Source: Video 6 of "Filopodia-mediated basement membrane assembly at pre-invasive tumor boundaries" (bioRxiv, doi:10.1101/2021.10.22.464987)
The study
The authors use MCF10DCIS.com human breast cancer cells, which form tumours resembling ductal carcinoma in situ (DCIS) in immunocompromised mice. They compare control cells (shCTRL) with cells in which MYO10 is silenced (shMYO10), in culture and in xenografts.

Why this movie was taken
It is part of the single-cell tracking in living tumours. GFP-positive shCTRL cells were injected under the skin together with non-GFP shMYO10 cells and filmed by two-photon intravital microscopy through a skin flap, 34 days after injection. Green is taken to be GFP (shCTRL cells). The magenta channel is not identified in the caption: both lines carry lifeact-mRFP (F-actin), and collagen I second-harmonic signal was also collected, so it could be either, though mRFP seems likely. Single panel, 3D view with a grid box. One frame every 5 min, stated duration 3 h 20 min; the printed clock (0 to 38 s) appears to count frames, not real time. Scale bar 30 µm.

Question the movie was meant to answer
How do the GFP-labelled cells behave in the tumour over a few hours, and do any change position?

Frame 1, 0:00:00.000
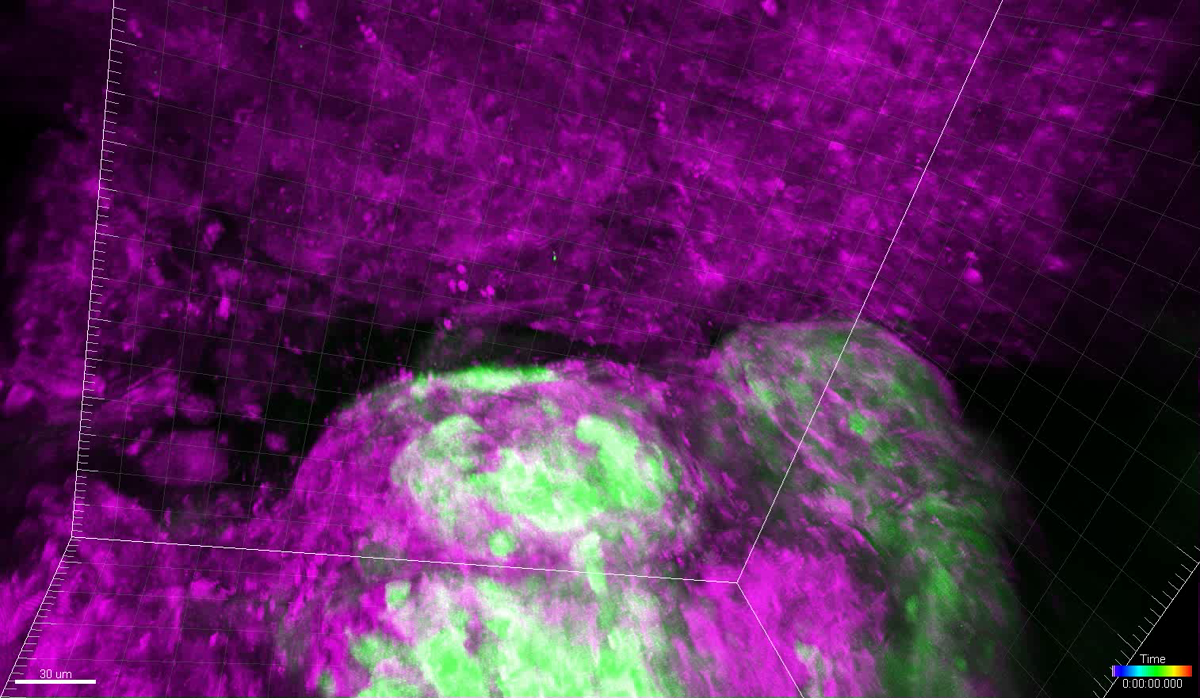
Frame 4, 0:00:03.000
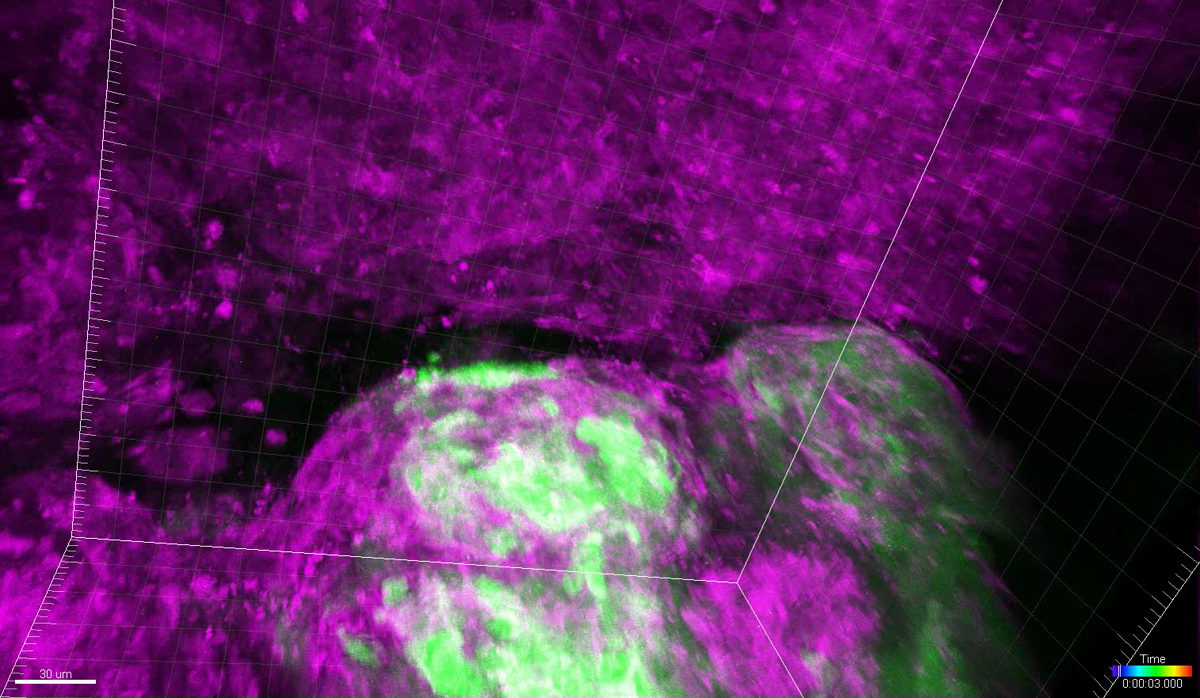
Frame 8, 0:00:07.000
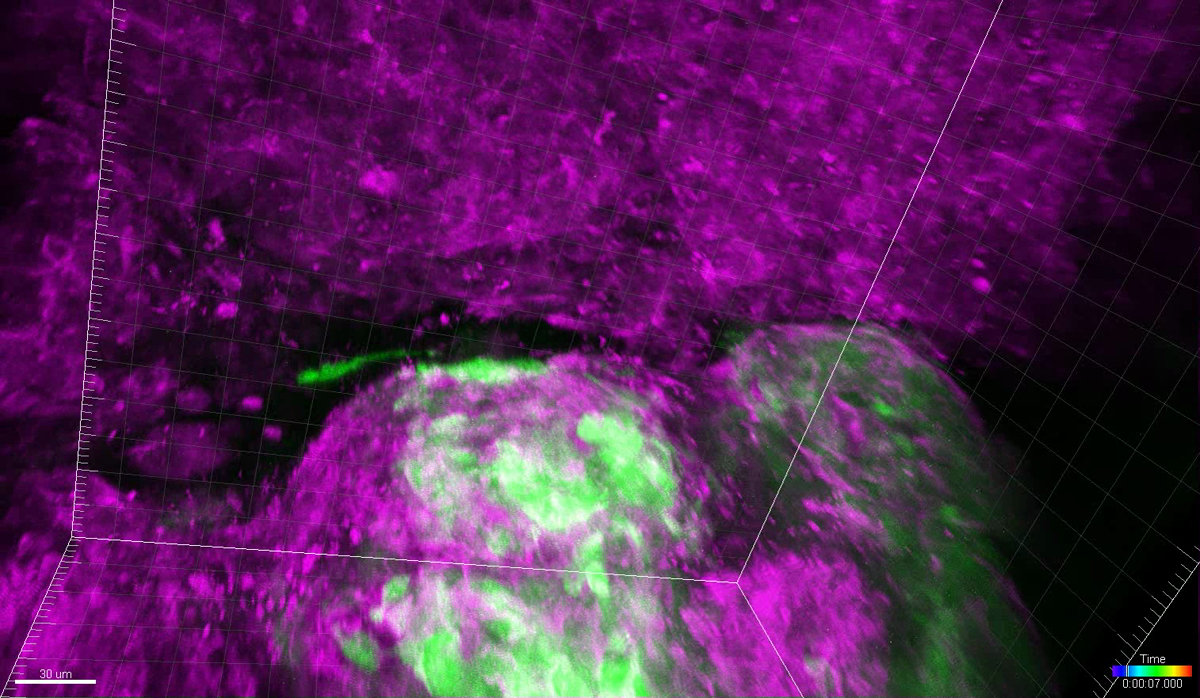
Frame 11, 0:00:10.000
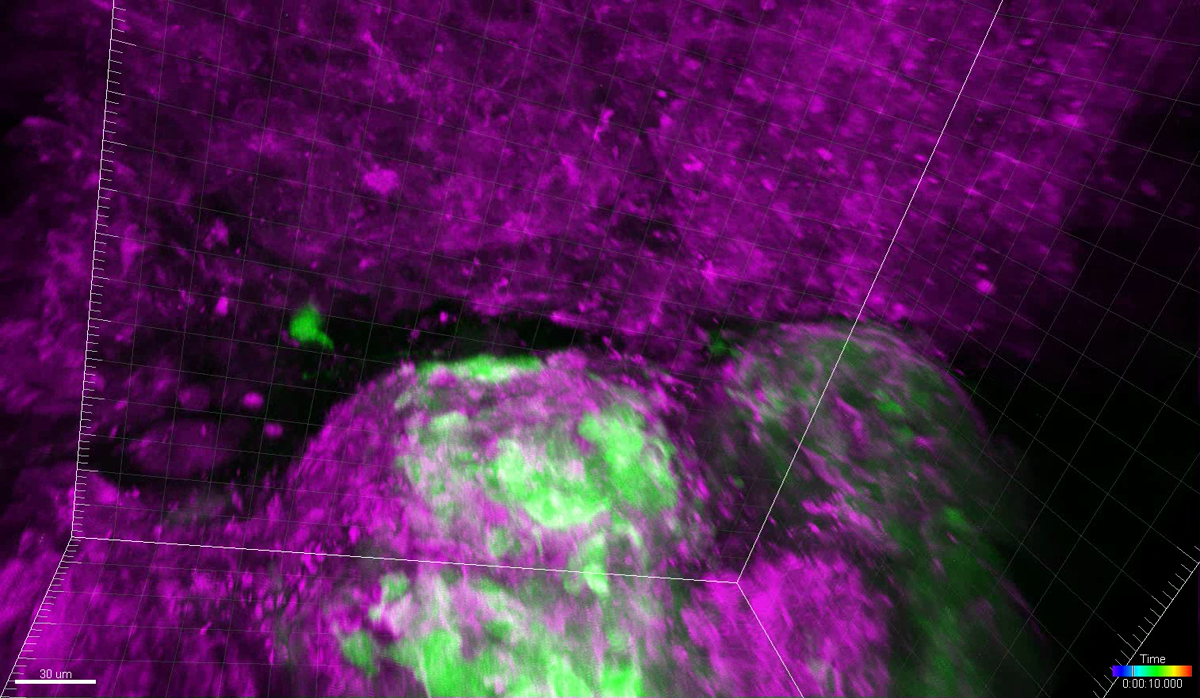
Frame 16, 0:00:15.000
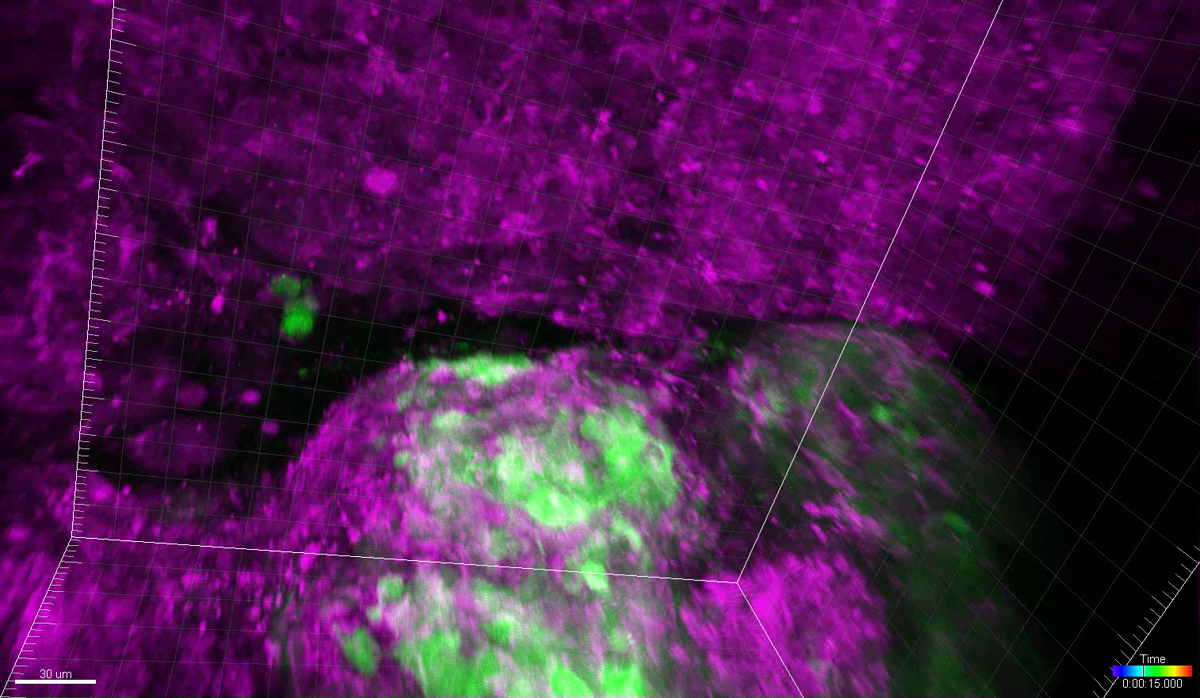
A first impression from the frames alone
A GFP-positive body changes from a thin streak to a fork to a compact round cell within about half an hour. Seen: small bodies at the cap edge (frames 4-5) become a thin rod sliding tangentially past the nest (6-8). The rod forks (9), and its mass gathers in the arm pointing away from the nest (10-12). Neighbouring unlabelled bodies in the gap barely move. Known: peak tip advance of about 3 µm/min, as measured in the notes, is fast for carcinoma crawling but ordinary for leukocytes. Inference: a carcinoma cell leaving a DCIS-like nest and switching from elongated to amoeboid shape as confinement drops would be notable. A host phagocyte that took up tumour GFP is a strong rival. Either reading matters, because tracking in such tumours would otherwise score it as a fast control cell.

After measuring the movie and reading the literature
The escaping green cell is the paper's own example
In one movie, one green-labelled cell leaves a tumour nest, forks and shifts its bulk into one branch within about half an hour; the authors already show this event in their Figure 2G, and its thin and round looks depend partly on viewing angle.

One green body in one movie really does leave the nest. Nothing lies in the gap at first; a dot appears at the cap edge at frames 3-4, becomes a streak 42-45 µm long and 6.5 µm thick by frames 7-8, forks at frame 9, and is compact, about 17 x 14 µm, at frames 12-14. Its green signal is roughly conserved over frames 7-12 and neighbours hardly move, so it is best read as one object.

The event is not new. Figure 2G of the preprint shows it at 0, 10, 20 and 30 minutes with arrows, and the text cites Video 6 for control cells migrating out of DCIS-like acini.

What the body is, and how it moves, could not be tested: there is no host or human marker, raw stack or contractility readout.

The amoeboid switch is weakly supported. From the camera angle in Figure 2G the 10-minute 'streak' is a plump wedge and the 30-minute 'round' cell is elongated with a tail. The compact phase is short: from frame 15 a new lobe grows as the old body empties, gone at frame 24. The 3 µm/min is the speed of a tip or of one 5-minute step; the centroid averages 0.57 µm/min over frames 5-30, within the authors' control values. Against an ordinary cell, its straightness, 0.70, is well above their 0.03-0.19, although a short 2D track inflates it.

Its red label is nearly absent: red/green about 0.1, against a 1st percentile near 0.4 in the green nest, and only 0-1.6% of green pixels are so low in Video 4. That would fit a host phagocyte loaded with tumour GFP, a documented kind of transfer. Against it, acid compartments quench GFP and spare RFP, the green looks bright and uniform, and low-red green pixels also occur in tumour-only culture and at the lower nest edge late in this movie. Nest red is inflated by overlying cells, so the comparison settles nothing.

My inference is a motile control carcinoma cell with low lifeact-mRFP (about 65%); a host cell carrying GFP, about 20%; a true amoeboid switch, about 8%; a depth or display effect, about 7%. What is left beyond the paper is a caution about one example cell lacking its second tumour label, and a label mismatch between Figure 2G (with shCTRL) and the Video 6 caption (with shMYO10). No other opened movie is an in vivo time-lapse, so recurrence is untested.

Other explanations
1. Host phagocyte carrying tumour GFP, about 20%. FOR: missing red; a fast single step; branching; high straightness. Transfer of tumour fluorescent protein to myeloid cells is documented (PMC9384993, PMC10765531). AGAINST: bright uniform green; acid compartments quench GFP and spare RFP (PMC11864615), so digested material should look red. Transfer of cytosolic GFP alone is not excluded. Untested: no host marker.
2. True elongated-to-amoeboid switch of a carcinoma cell, about 8%. FOR: compact in frames 12-14 (1 body). AGAINST: it is slow when compact (0.18-0.29 µm/min, frames 13-17), re-extends at frame 15, and looks elongated from the other angle. Untested: no bleb or contractility readout.
3. Different objects entering from different depths, drift or another display effect, about 7%. FOR: late loss of green (71-84k at frames 24-25). AGAINST: continuous shape in frames 5-14, static neighbours, the authors' second 3D view.

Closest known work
Nearest: source preprint 10.1101/2021.10.22.464987 (opened): same event, same movie. Left over as new: only shape and speed numbers, the second extension, and the missing red label.
PMC6176993 (passages opened): intravital breast cancer; cells detach and migrate singly, spindle-shaped. Same: single-cell detachment in vivo. Differs: 4T1 and MMT tumours.
PMC9869768 (passages opened): review of amoeboid movement in leukocytes and cancer cells. Differs: no DCIS exit event.
PMC9384993 (passages opened) and PMC10765531 (passages opened): tumour fluorescent proteins in tumour-infiltrating immune cells. Same: the rival's mechanism. Differs: ZsGreen and other proteins in B16 melanoma, not GFP in DCIS xenografts.
PMC11864615 (passages opened): GFP quenched and RFP retained in acidic compartments; used to weigh the rival.

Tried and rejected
- Drift or spliced frames: rejected.
- Several objects passing in depth: unlikely, not excluded.
- Absence of red as proof of a host cell: rejected, because low-red GFP pixels occur in tumour-only cultures, although rare in Video 4.
- Speed as proof of a leukocyte: rejected; about 3 µm/min is a tip or single-step value, mean 0.57.
- Stable round (amoeboid) state: rejected; re-extension from frame 15.
- Match to the authors' straightness values: failed (0.70 against 0.03-0.19).
- Journal version searched for, not found.
- One script returned no output and was rerun as a check.

